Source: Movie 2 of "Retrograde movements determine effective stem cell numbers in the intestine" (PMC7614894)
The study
The authors compare stem cells in crypts of the mouse small and large intestine, using live imaging, lineage tracing and modelling, and test what influences cell position and movement.

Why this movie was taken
It belongs to an assay on decellularised mouse small intestine, a cell-free matrix that keeps the crypt and villus shape. Single Lgr5+ cells, sorted from Lgr5eGFP-Ires-CreERT2 mice and stained with a far-red CellTracker dye, were seeded on top. Left: a cartoon of the setup with a depth colour scale. Middle: stills labelled 1.5, 3 and 5 h, with the Lgr5+ cell in green and collagen dye (Col-F) in grey. Right: the video, where colour codes depth, not a marker: blue at 0 µm, through magenta, purple, green and yellow, to red at -48 µm. A box marks one cell. Methods give spinning disk stacks, 2.5 µm steps, every 2 min for about 4 h. No clock is visible in the video panel in the frames seen; scale bar length and whether the scaffold came from a control or drug-treated mouse are not stated.

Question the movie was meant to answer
Do single Lgr5+ cells on the scaffold change position over hours, sideways or in depth, and if so how?

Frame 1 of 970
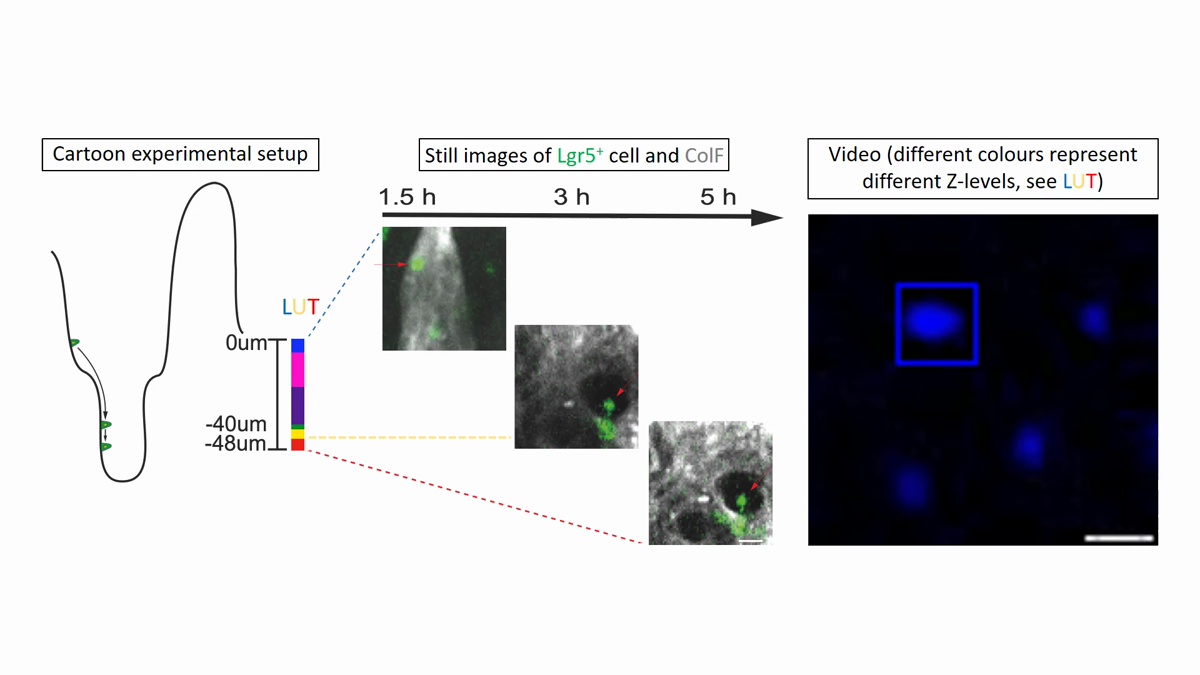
Lgr5+ stem cells normally sit at the base of small-intestinal crypts, wedged between Paneth cells that supply Wnt, Notch ligands and EGF. In intact epithelium, division in the crypt drives a flow of cells up onto the villus, so a stem cell must resist or counter that flow to stay near the niche. This assay strips that context away: the decellularised scaffold keeps the crypt-villus shape and basement-membrane matrix, but has no Paneth cells, living stroma or epithelial neighbours to push or pull. Sorted Lgr5+ cells landing on it can therefore reveal whether a lone cell changes position by itself, perhaps guided by adhesion, curvature or matrix-bound signals, though passive settling under gravity or scaffold drift could also lower a cell.

At the start, the boxed cell and the few others in view are well separated and are all shown at the shallowest level, near 0 µm. Box, cells and background share the same depth code, so it marks the level being displayed rather than a depth measured for each cell. The 1.5 h still places the tracked cell on a villus wall, whereas the later stills show it within a crypt opening, the route the cartoon proposes. The boxed cell is slightly elongated, but at this resolution that does not establish polarity or protrusions. No movement can be judged yet, and the other cells offer a comparison for shared drift.

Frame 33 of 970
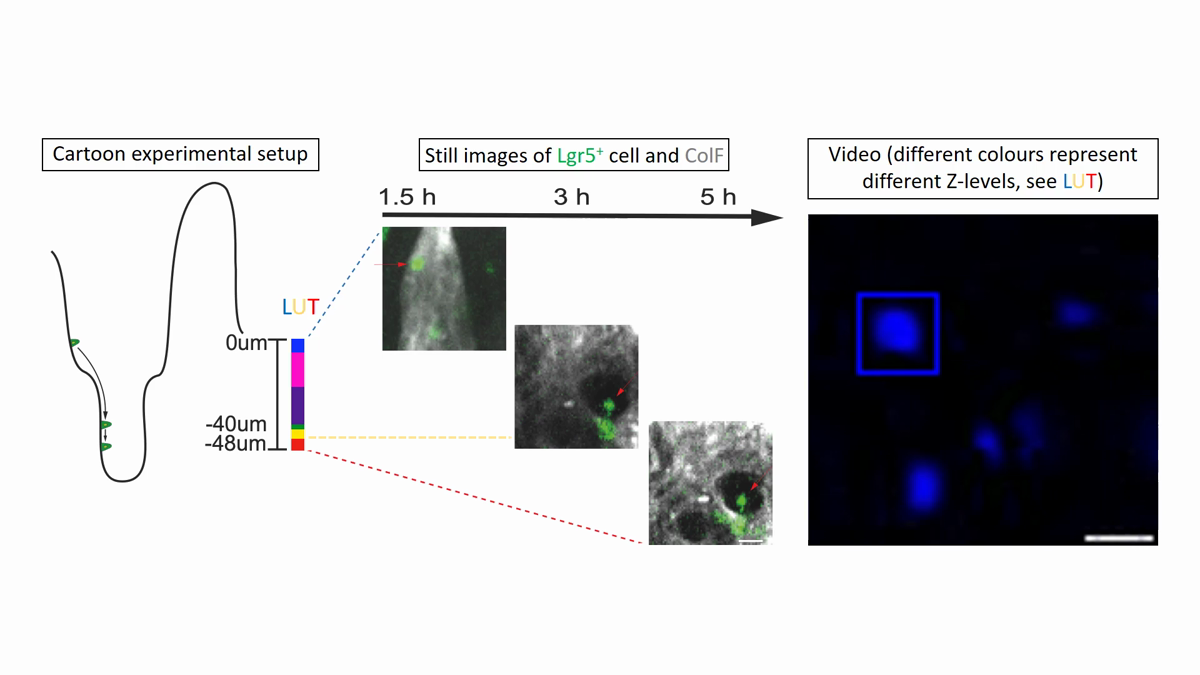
The tracked Lgr5+ cell has begun to move sideways over the scaffold: it shifts by roughly half to two thirds of its own length, mostly in the second half of the interval. The displayed level is still the shallowest, which says nothing yet about whether the cell has descended. It starts out elongated along its eventual line of travel and ends more compact. This would fit a front-extension and rear-retraction cycle driven by actomyosin and integrin grip on the matrix, but rolling or a changed view could look the same.

Shared drift cannot explain all the motion. The cell across the field shifts the same way by about half as much, while the one below edges the opposite way. Without epithelial neighbours to push them, the cells may be crawling independently, although local scaffold movement or fluid flow remains possible. The single signal between them becomes two, which could be two cells separating or one entering this depth; division is not established.

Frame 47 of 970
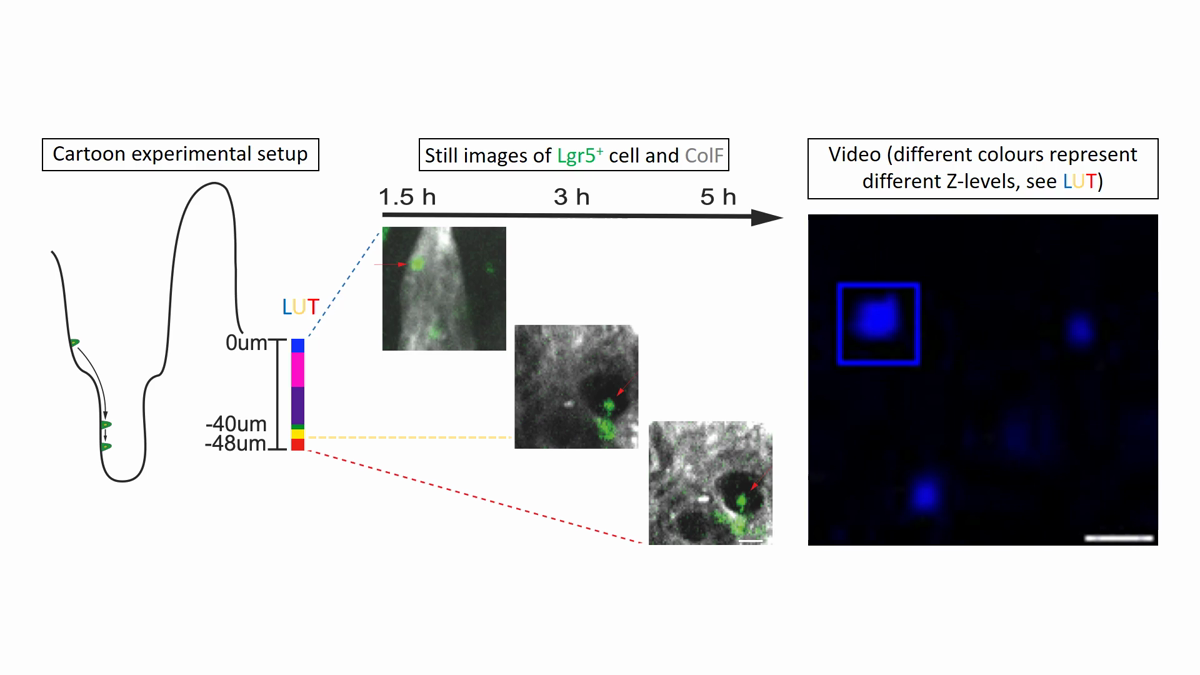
The tracked Lgr5+ cell keeps crossing the scaffold surface, advancing about half its own length in a single step of the recording. The displayed level is unchanged, so descent cannot be judged. The arrangement of cells now closely matches the 1.5 h still, in which the tracked cell and the lower one lie on the villus while the cell across the field lies in the dark gap beside it. That neighbour now goes a different way and rounds up from its elongated outline, while the lower one moves only slightly. This further weakens whole-scaffold drift. Independent crawling, probably by actomyosin contraction and changing grip on the matrix, fits the cells on the villus; the neighbour in the gap may be on another surface or loosely held, and fluid could be moving it.

The tracked cell broadens and shows a small bump on one corner. The bump does not point along this step, so it could be a new protrusion, a bleb or a retracting edge.

Of the two signals in the centre, one almost vanishes and the other dims. They have probably left this depth or detached, which makes the earlier appearance of two signals a poor case for division.

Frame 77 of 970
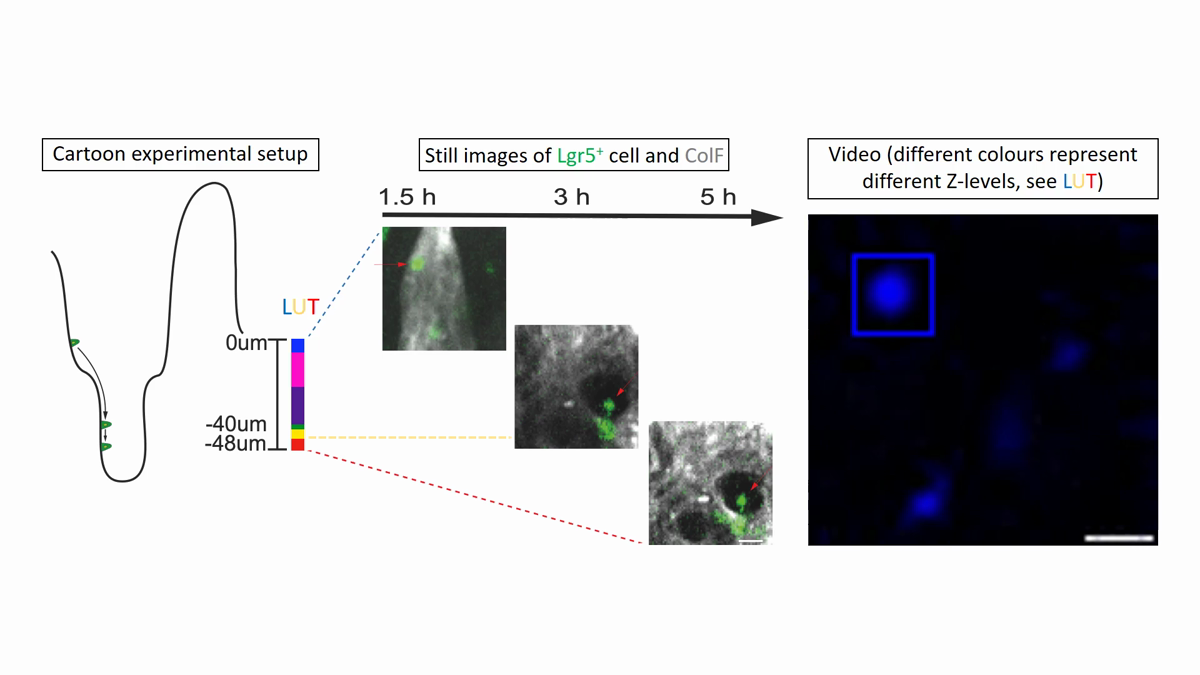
The tracked Lgr5+ cell makes a larger step across the scaffold, about two thirds of its diameter in all; the displayed level does not change. It first stretches along its coming line of travel, then arrives rounded. This repeats the earlier sequence and strengthens the case for crawling, probably actin-driven extension and grip followed by actomyosin pulling in the rear. The apparent pause beforehand is a held time point, not a resting cell. The corner bump seen before faces the way the cell then moves, so it could have been an early leading protrusion.

The cell across the field moves almost the opposite way, lengthens and dims. The lower cell's body barely shifts, but it sends out a tapering arm toward the field centre and a shorter extension on the other side. Shared drift or passive rocking explains such an arm poorly, so this cell is probably probing the matrix without neighbours. The central signal is now a single faint, elongated one, giving no support for division.

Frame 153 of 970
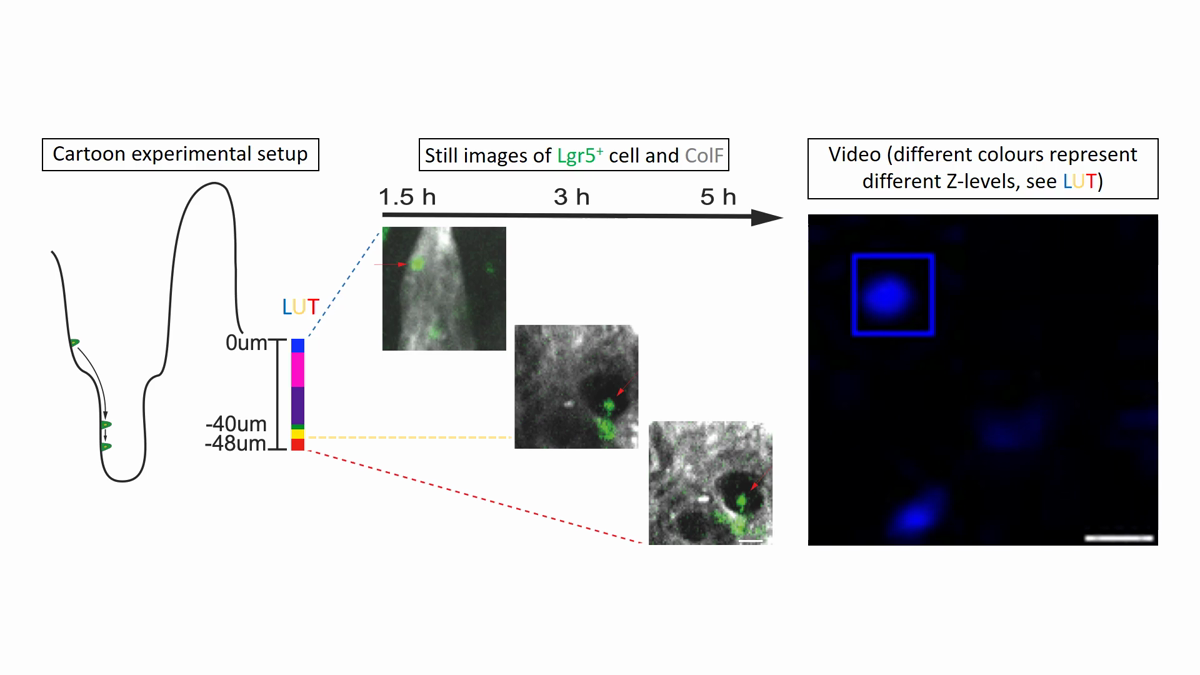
The tracked Lgr5+ cell has largely stalled. It makes one early step of about a third of its diameter, then only wobbles and changes outline over four further time points, so this is a real pause. The displayed level is unchanged. Its crawling seems intermittent, perhaps because its grip is too strong or its front–rear polarity is not sustained.

The cell across the field instead travels for more than a tracked-cell diameter toward the faint central cell, dimming until their signals join. Such progress beside a stalled cell argues further against scaffold drift, although a cell off the villus wall could be carried by fluid. The pair may be touching, or merely overlapping in projection; attraction cannot be inferred from one encounter. The dimming may mean they are leaving the bright focal depth, but it does not establish descent.

The lower cell first rounds up and its arm fades, then it lengthens again and slides away from the field centre. Correcting my last note, the arm toward the centre more likely became a trailing tail than a guiding probe, with the short opposite extension marking the eventual front. This fits actomyosin pulling in the rear.

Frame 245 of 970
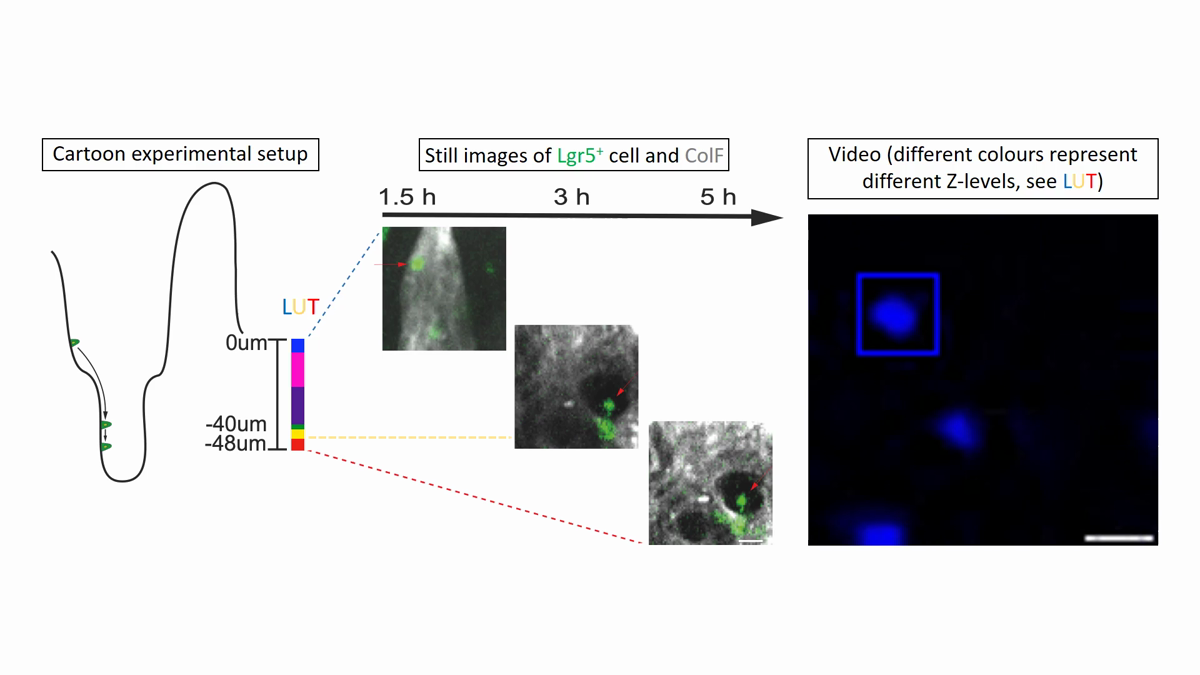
The tracked Lgr5+ cell stays stalled for five further time points, changing outline without net travel, then makes a quick step of about two fifths of its diameter. The displayed level is still the shallowest. A long pause followed by a jump fits intermittent crawling, perhaps because polarity or grip must be re-established before each advance.

The lower cell slides steadily away from the field centre until the field margin cuts it off, showing that a lone cell can also keep one direction for a while. The central signal nearly vanishes, returns, stretches, then brightens into a compact wedge nearer the tracked cell. This recovery at the same level weakens dimming as a sign of descent, and a lasting pair is not supported because only one clear cell remains.

That brightening coincides with the tracked cell's step and a faint new signal at the far margin, so refocusing may contribute. The cells' differing displacements still argue against simple shared lateral drift.

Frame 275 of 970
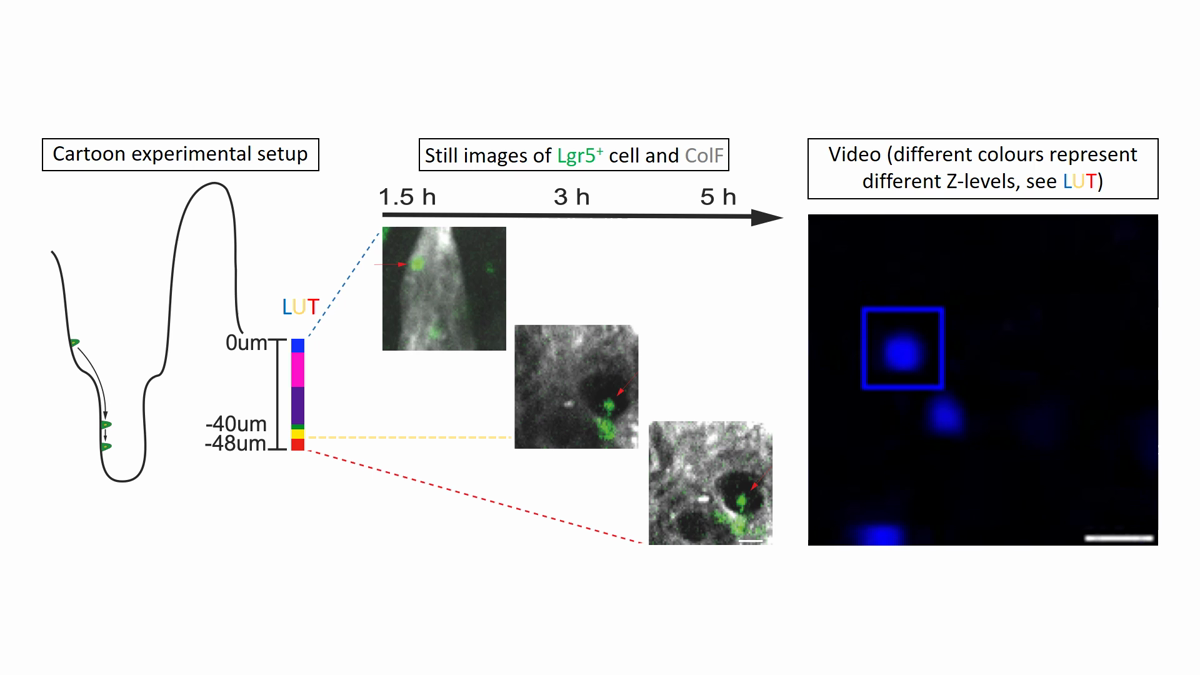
The tracked Lgr5+ cell now turns its stop-and-go movement into a longer run, covering almost its own diameter across the scaffold. The displayed level does not change, so only sideways movement can be judged. The stillness at first is a held time point; the cell then advances at both time points of the interval, the second step about twice the first. The lower cell at the field margin barely moves meanwhile, which again argues against whole-scaffold drift.

The cell rounds up and becomes more compact as it travels. This could be rear retraction, or a low-adhesion, contractile mode of crawling; a loosely held cell rolling along the matrix would look similar, and no clear leading protrusion is visible.

The central cell shifts about half a diameter toward it, changing from a wedge to a compact outline and then slightly elongated, so the gap between them shrinks by roughly two fifths. Both cells contribute, but the tracked cell does not head straight for its neighbour, so chance or a shared path along the local matrix is as plausible as attraction.

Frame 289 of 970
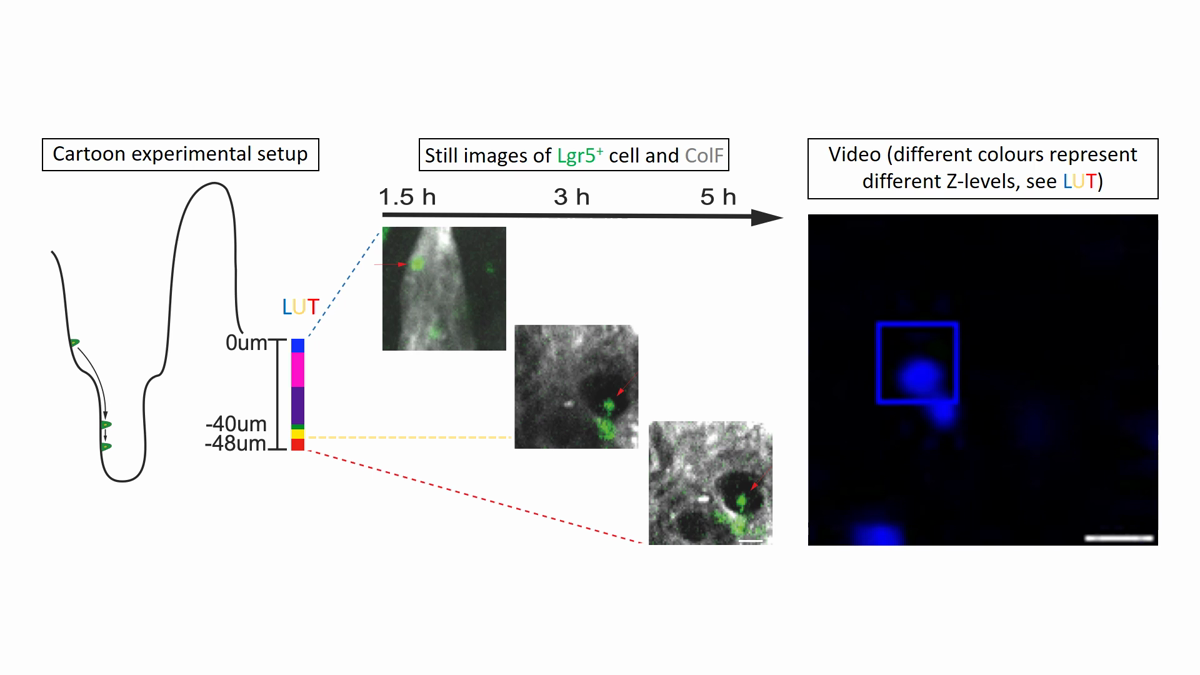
The tracked Lgr5+ cell continues its run and closes on the central cell, advancing about four fifths of its diameter in one time point, its largest step since the run began. The displayed level does not change. Their centres are now roughly one cell diameter apart, and their signals meet. The central cell barely shifts, so the tracked cell does nearly all the approaching, and the nearly still lower cell again argues against whole-scaffold drift.

Unlike the previous run, this step points almost straight at the neighbour. Attraction becomes a little more plausible, but a shared groove in the matrix or chance could produce the same path. The tracked cell stays rounded with no clear leading protrusion, so the mode of crawling remains open.

The central cell narrows and tapers toward the tracked cell, as might happen if the two are starting to adhere, perhaps through E-cadherin. The box edge crosses the junction, however, and projection could mimic contact. Whether they stay together will be a better test.

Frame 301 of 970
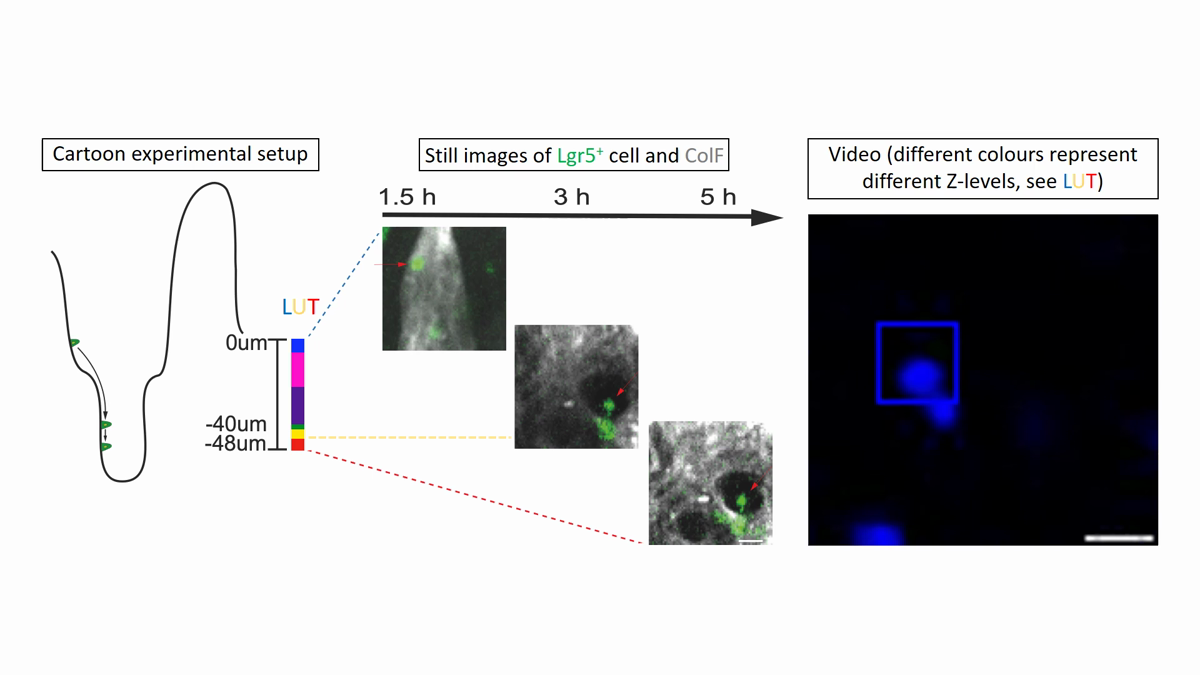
The tracked Lgr5+ cell and the central cell do not visibly change: they keep the same positions, outlines and meeting point at the same displayed level. The lower cell at the field margin is equally unchanged.

Even the faint background signal is the same, so this is one held time point rather than living cells pausing together. The stillness therefore cannot be read as a stall in crawling, and it does not pass the test I set of whether the two cells stay together. Adhesion, chance contact and overlap in projection all remain open. The next real time point should help: adhering cells would be expected to move or deform together, while cells that merely crossed paths should separate.

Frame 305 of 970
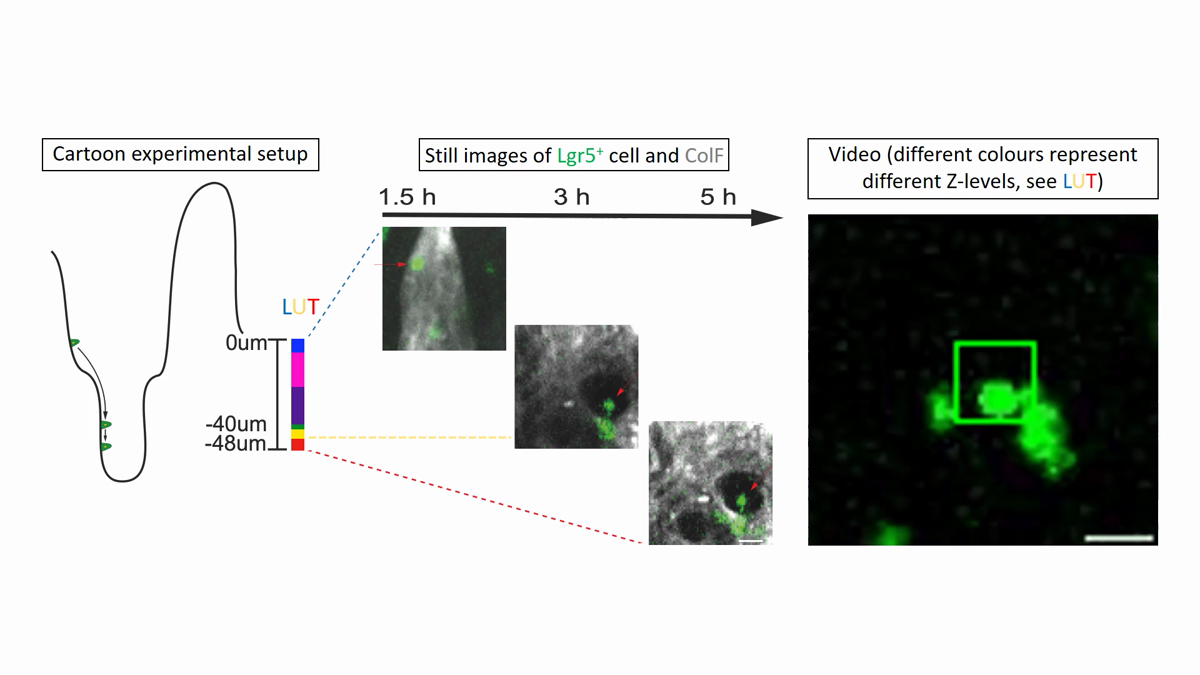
The boxed Lgr5+ cell is now shown roughly 40 µm deeper, the first sign of descent, but the descent itself is not seen. The whole view switches at once, with no level in between, and the box lands about two cell diameters to the side, more than twice the largest step seen so far. That is very fast for crawling, so either time points are left out or the box has passed to another cell; identity rests on the authors.

The neighbours make this more open. A small cell now lies almost exactly where the central neighbour was, the margin cell is still at the margin, and the elongated, lumpy mass beside the boxed cell overlaps a faint haze already present at the shallow level. Of the main cells, only the boxed one is out of place. The haze suggests that the mass was already lying below. The neighbours may have come down too, or different cells may lie beneath one another. If several cells sank together, gravity or settling would explain it at least as well as one cell crawling down the wall.

At this depth the boxed cell is compact and linked by a thin bridge to the mass, which could be one spread cell or a few. If the small cell is the earlier neighbour, the contact with it did not hold.

